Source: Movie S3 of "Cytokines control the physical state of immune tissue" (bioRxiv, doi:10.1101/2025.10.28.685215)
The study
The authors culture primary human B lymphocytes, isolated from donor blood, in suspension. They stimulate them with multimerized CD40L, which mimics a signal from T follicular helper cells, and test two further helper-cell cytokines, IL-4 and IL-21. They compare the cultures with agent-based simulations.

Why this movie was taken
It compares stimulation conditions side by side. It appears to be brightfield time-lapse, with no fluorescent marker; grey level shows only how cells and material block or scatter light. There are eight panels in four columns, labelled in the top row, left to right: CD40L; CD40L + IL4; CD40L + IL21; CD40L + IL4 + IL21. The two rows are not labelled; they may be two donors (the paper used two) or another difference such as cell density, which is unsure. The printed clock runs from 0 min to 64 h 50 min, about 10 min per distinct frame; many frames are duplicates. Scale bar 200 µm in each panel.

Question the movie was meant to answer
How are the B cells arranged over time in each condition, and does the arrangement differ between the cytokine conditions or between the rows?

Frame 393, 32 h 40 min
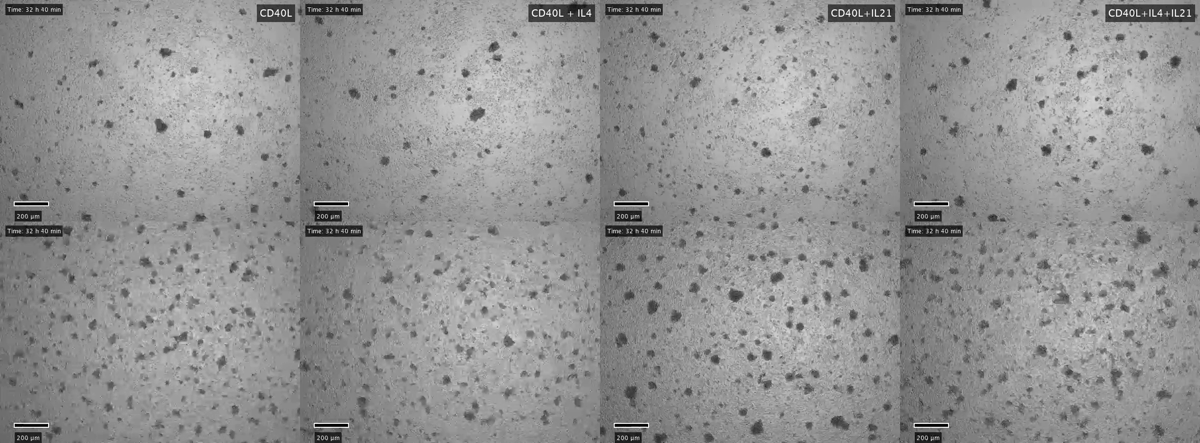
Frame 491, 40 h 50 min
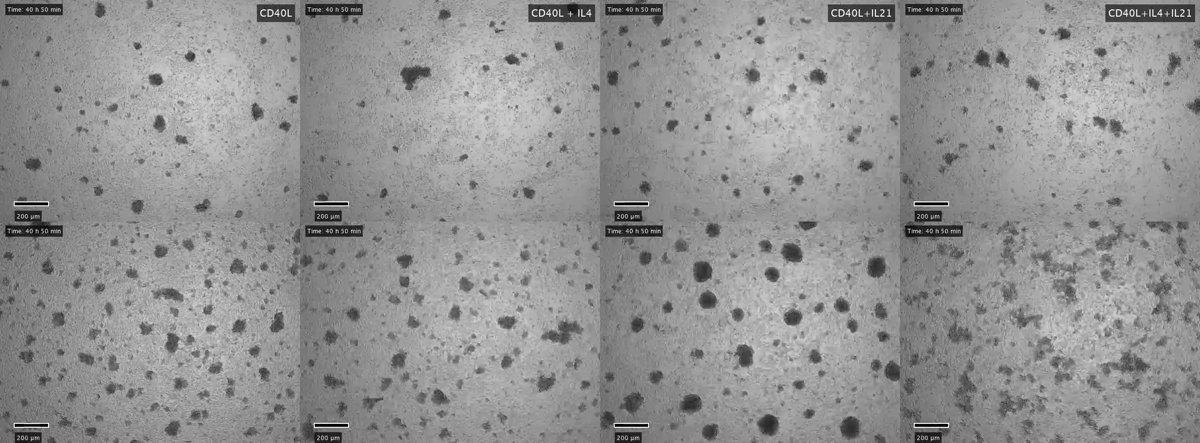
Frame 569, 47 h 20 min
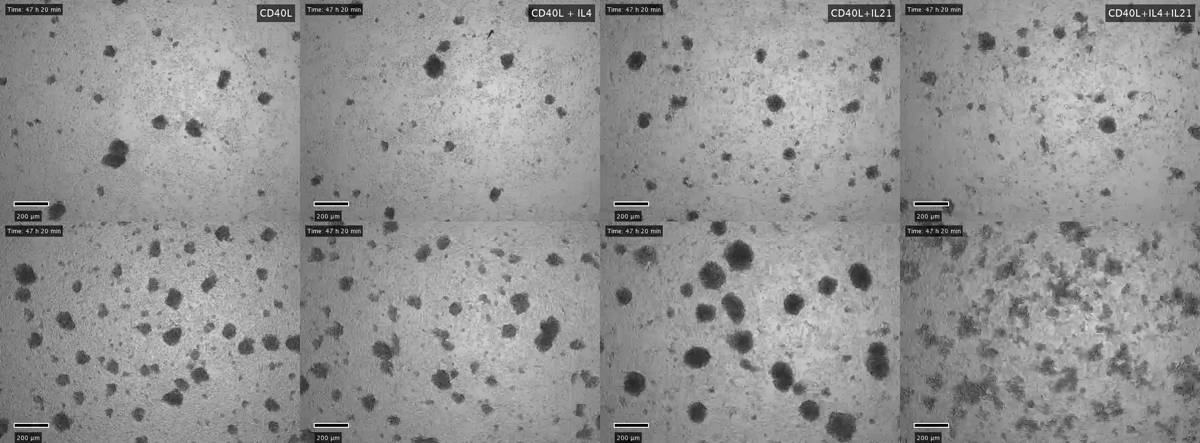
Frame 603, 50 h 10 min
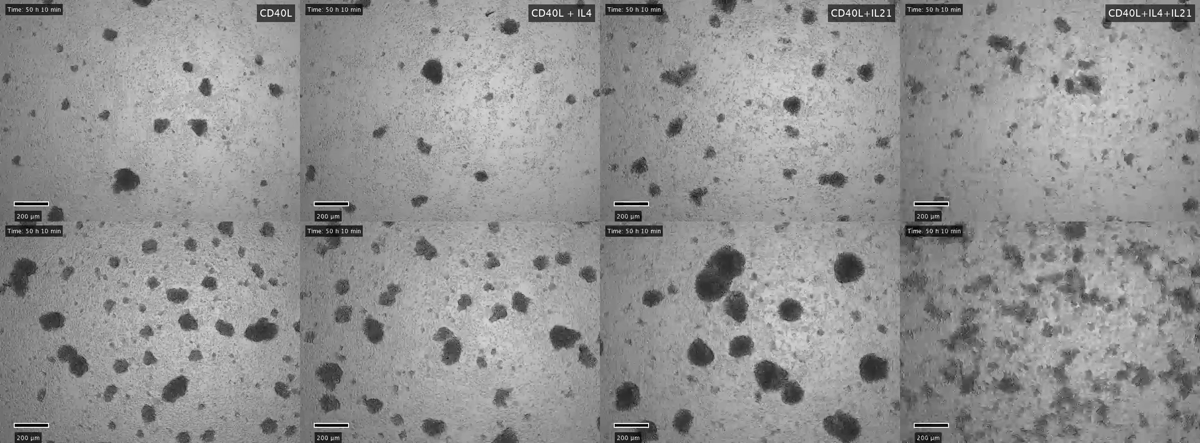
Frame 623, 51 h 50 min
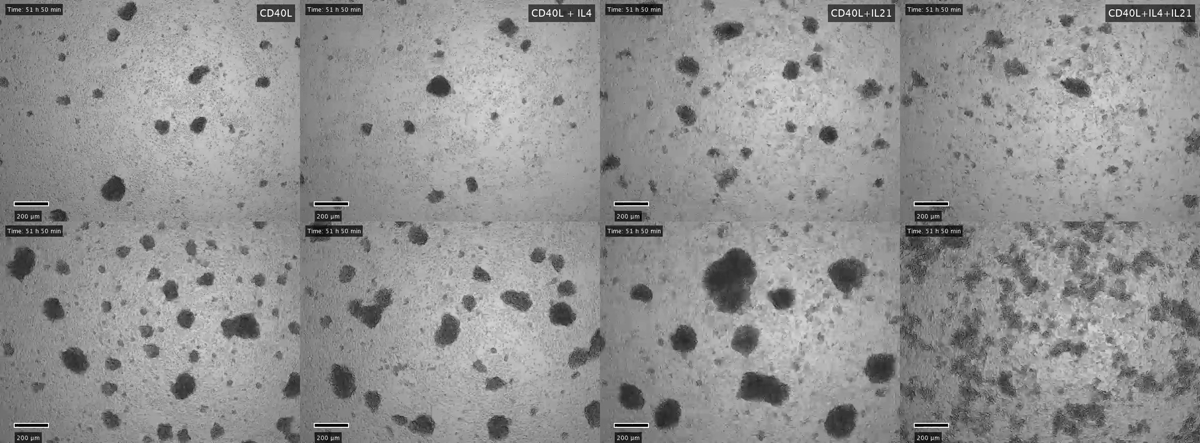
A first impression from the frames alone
The earliest culture to cluster seems to lose its large clumps and return to many small ones. Seen: this culture leads clump formation at 3-16 h and has conspicuous dark clumps at about 28-40 h. By 58-65 h the field holds mostly small, paler clumps and many fine particles, while upper CD40L and CD40L + IL4 keep a few smooth bodies. The notes describe individual fusions here but not this net reversal. Inference: shedding or break-up may exceed fusion, beginning before the clear loosening in lower CD40L + IL21. Cell death, or large clumps leaving the field, could give the same picture. The breaking of individual clumps was not followed.

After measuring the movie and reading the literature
B-cell clumps meet but often part again
In B cells given CD40L, IL-4 and IL-21, the big clumps do not vanish as first thought: they stay larger than before, but clumps that touch often separate again, one big clump visibly broke up, and many new small clumps fill the space.

What speaks against a strong claim comes first. Viability, division, adhesion and whole-well views could not be tested. Of seven lasting splits inspected in the upper triple-cytokine well, only one is clear break-up of a large clump; most are small or adjacent clumps that touched and parted. In both triple wells merges equal or outnumber splits over the run, and in the upper well splits shrink with a stricter threshold (17/17, 7/11, 3/10) or a two-hour rule (8/11, 3/7, 0/5).

The question was whether the first culture to cluster, upper CD40L + IL-4 + IL-21, loses its large clumps and returns to many small ones. Half holds. Small clumps do return: 31 objects at 36 h, 66 at 63.8 h, while CD40L and CD40L + IL-4 keep falling. But the large clumps are not lost. The dark clumps of 28 h are at most about 72 um wide; the largest is about 167 um at 50 h and 183 um at 63.8 h. At a stricter threshold size plateaus after 50 h. One fused clump stays in view to the end, partly hidden by the label around 57-61 h, which helps explain a dip in large-clump area near 58 h.

The suggested break-up is partly right. One large body comes apart into several pieces at 62.2-63.8 h. Counting separations and merges lasting an hour, 2 of 2 triple wells have the highest ratio in their row: at one threshold 7/11 above and 55/75 below, against 0/9 and 2/47 with CD40L alone, 2/5 and 2/57 with IL-4, 4/12 and 7/49 with IL-21. Crowding is only partly controlled: wells with similar object numbers split less, but looser, paler objects may also be cut more easily by a threshold.

The best-supported reading is that contacts between clumps are less durable with IL-4 + IL-21 while new small clumps keep forming. Background texture and total dark area rise, and these signals expand human naive B cells in other cultures; that expansion or weaker adhesion is the cause here is inference. A net return to the start is not supported.

No other movie repeats it independently; S1's upper CD40L panel is the same well. The late rebound was shown in one well.

The preprint already reports that IL-21, most strongly with IL-4, disperses clumps, and plots end-state circularity for two donors. All four figures and the SI Methods were opened; none plots clump number, size, splits or merges over time. What is left as new is modest: large clumps persist, small ones return, and in both triple wells separation occurs far more often relative to merging than elsewhere.

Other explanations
1. Net reversal, break-up exceeding fusion (reader; about 7%). For: object count doubles; large area dips 2417 to 1358 px at 50-58 h. Against: it recovers to 3071 px; splits do not outnumber merges in scored totals.
2. New small clumps alone, with splits only passing contacts or overlaps in a crowded, paler field (about 25%). For: 6 of 7 inspected events are not clear large break-ups; lower triple is crowded (40 objects late at 0.75). Against: lower CD40L (30 objects, 2/47) and upper CD40L+IL21 (21 objects, 4/12) are comparably crowded to the upper triple (23 objects, 7/11), yet split less relative to merging; one large break-up was followed. Paler, looser objects could still be cut more easily by a threshold.
3. Large clumps leaving or hidden by the label (about 3% as sole cause; it contributes to the 58 h dip). Against: the main clump is fully visible again by 63 h.
4. Cell death and crumbling (about 5%): not testable, no viability marker; total dark area rises, which does not exclude it.

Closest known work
Nearest: source preprint 10.1101/2025.10.28.685215 (opened): same wells and same general claim of cytokine-driven dispersal; its measure is end-state circularity. Left as new: counted splits against merges, persistence of large clumps, late return of small ones.
PMC8151070 (opened, passages): human naive B cells, CD40L with IL-21 and/or IL-4 increases expansion by day 6; fits growing supply; the passages returned have no clump dynamics.
PMC12304294 (opened, passages): CD40L feeders with IL-4 and IL-21; more small clusters with high-CD40L feeders; no break-up over time in the passages returned.
PMC5268775 (not opened, abstract only): pig memory B cells, CD40L + IL-21, expansion then falling viability; fits the death rival.
Eight searches of titles and abstracts gave no count of B-cell clump fission.

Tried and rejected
Raw single-frame split/merge counts: dominated by flicker (42/42 in the last 5 h), rejected. Threshold 0.85 also tried: triple 32/34, CD40L+IL21 44/74, CD40L+IL4 4/17, CD40L 0/19; noisy, and there CD40L+IL21 has more splits in number than the triple, though a lower ratio. A 2 h rule lowers the upper triple to 8/11, 3/7, 0/5; the lower triple keeps 32/43, 27/26, 12/22. Summed optical signal is only a rough proxy. Tracing each small clump to its origin, whole-well views, viability and division were not possible.

